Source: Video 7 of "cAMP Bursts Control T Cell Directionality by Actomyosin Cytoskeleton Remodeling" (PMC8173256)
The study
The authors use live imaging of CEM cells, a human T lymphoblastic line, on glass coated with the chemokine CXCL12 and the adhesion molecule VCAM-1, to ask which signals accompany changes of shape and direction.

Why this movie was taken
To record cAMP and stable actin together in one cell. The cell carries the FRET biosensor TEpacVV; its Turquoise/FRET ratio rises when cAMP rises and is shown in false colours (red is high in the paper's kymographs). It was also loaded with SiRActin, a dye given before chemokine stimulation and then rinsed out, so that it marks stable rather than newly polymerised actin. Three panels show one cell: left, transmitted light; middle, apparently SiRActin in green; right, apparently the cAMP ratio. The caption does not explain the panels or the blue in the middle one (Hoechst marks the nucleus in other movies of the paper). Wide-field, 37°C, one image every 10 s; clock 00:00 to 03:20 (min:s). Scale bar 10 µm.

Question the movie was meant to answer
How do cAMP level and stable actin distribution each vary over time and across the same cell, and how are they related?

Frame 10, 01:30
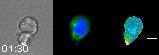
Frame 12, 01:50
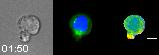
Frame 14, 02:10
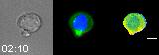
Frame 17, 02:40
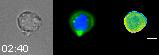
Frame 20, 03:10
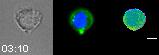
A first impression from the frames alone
A second cAMP hot spot, separate from the tail, gathers no stable actin. Seen: a patch appears on this flank at frame 10, strengthens through frames 11-14 and remains among the higher regions in most frames to 19. In frames 11-12 a lower-ratio stretch separates it from the knob. SiRActin on this flank stays a thin rim while the tail becomes very bright. Inference: high cAMP alone is not enough to gather stable actin; geometry, contractility or adhesion at the tail must also matter. Two patches also fit two sites of synthesis better than a single source in the tail. Edge pixels and the groove make the separation less certain.

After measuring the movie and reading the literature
CAMP shoulder hot spot lacking an actin knot
In one T cell pulling in its front, a biosensor for the signalling molecule cAMP reads briefly high at a second spot on the cell body, but the spot soon merges into a general rise, and the paper already says that stable actin gathers in one restricted place while cAMP spreads through the cell.

The deciding tests cannot be run: the movie is false-coloured, so raw donor and FRET images, background correction and actin per unit thickness are out of reach. Everything below is one retraction of one cell.

The cell is pulling in its leading edge. What the first reader called the tail or knob is the retracting lamellipodium, its front. Stable actin moving there is the paper's central result.

A second high-cAMP region is seen. In 4 of 21 frames (01:30-02:00) the lower-right shoulder reads 0.06-0.10 hue units above the groove beside the knob; frames 1-9 stay within 0.036. Cautions: the regions hold about 10-15 pixels, the deeper measurement reaches zero in two of the four frames, the contrast ranks only fifth to eighth among 36 orientations because the knob's own edge is stronger, and frame 20 shows an equal contrast in reverse. From frame 14 shoulder, groove and front are one warm arc, though the shoulder stays warmer than the remaining cytoplasm to frame 19.

I favour a plain reading: cAMP spreads from the front through cytoplasm around a low-ratio nucleus, and the shoulder is where that cytoplasm first shows. The nuclear term improves the fit greatly in frames 11-14. It does not explain the start: in frames 10-11 Hoechst is higher at the shoulder than in the groove, and the groove deficit remains. Letting the panels be out of step by 2-3 pixels helps, but that shift was chosen afterwards and leaves a residual. A fixed-axis registration-like error also affects the outer rim in all three cAMP movies. So cause is untested, and a real local maximum stays possible.

Shallow shoulders next to a hot front appear in 4 of 4 Movie 6 retractions tested and 1 of 1 in Movie 5, on at least one side in at least one frame. That search was lenient. Neither movie shows stable actin.

At the shoulder SiRActin makes no knot: 66-86 grey levels against 142 rising to 237 at the front. But 'gathers none' overstates it, since its level relative to the back rose from about 0.4 to 1.07 as cAMP rose, perhaps partly because the nucleus moved.

The inference that high cAMP alone does not place stable actin is the authors' own: a restricted zone of accumulation although cAMP invades the whole cell, perhaps through anchored PKA. Two sites of synthesis are not supported; a ratio map cannot separate source from sink (inference). What is left is a brief, small, unexplained shoulder in one cell, unmentioned in the text but visible as a yellow rim in Fig. 5A. I score it low.

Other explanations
1. A real local second maximum, from synthesis, slower breakdown or restricted diffusion (about 15% together; two synthesis sites about 7%). For: residual +0.05 to +0.08 in frames 10-13 after distance, Hoechst and edge-gradient terms. Against: lasts 30-40 s, appears two frames after the knob, and a ratio map cannot tell source from sink. Needs raw channels, a cAMP-dead sensor and confocal or TIRF: not available.

2. Misregistration or background error as main cause (about 20%). For: fixed-axis rim dipole, mostly 35-70 deg in Movies 5 and 6, in Movie 6 the same whichever side the front is on; same axis, opposite sign in Movie 7 (220-254 deg, up to 0.17). The groove in frames 10-11 is thin, where background error is largest (inference). Against: flank is about 75-90 deg off that axis, 3-5 px deep, and an edge-gradient term removes little of it in frames 11-13. The decisive test, correcting the raw channels, cannot be run.

3. Motion between the two FRET exposures (about 5%). For: separation coincides with fast retraction. Against: the flank stays high when the body is nearly still (frames 15-17).

4. Late actin response at the flank. Paper: mean lag 40.5 s, range about 0-100 s. The flank is high for about 90 s with no knot; a lag at the top of that range cannot be excluded. The flank's relative SiRActin rise in frames 9-11 also leaves open a weak response.

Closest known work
Nearest: PMC8173256 (source; opened), same cell and same conclusion that stable actin accumulation is restricted while cAMP is cell-wide. Left over: only that one body shoulder is briefly a separate cAMP maximum in this cell, and that it has no actin knot. PMC4397040 (opened by passages): the H187 sensor, expressed predominantly in the cytosol; no migrating cells. PMC2978719 (opened by passages): transient local cAMP at macrophage phagosomes with thickness-corrected FRET and a control construct; same kind of local signal, different process. PMC4896925 (not opened; abstract): AKAP-anchored PKA in T cells.

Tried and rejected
Chroma subsampling: hue differences over even and odd pixel pairs similar, 0.029 vs 0.026. Single gradient from the knob: R2 0.07-0.35 in frames 10-19. Nucleus alone from the same frame: fails for the groove in frames 10-11. Registration as sole cause: wrong axis and depth, though raw channels are missing. Frames 14-19 as separation: no dip. SiRActin saturation: 2-8 px, too few to matter for sign. Not run because data are absent: raw donor/FRET plots, thickness-normalised SiRActin, dead-sensor control.

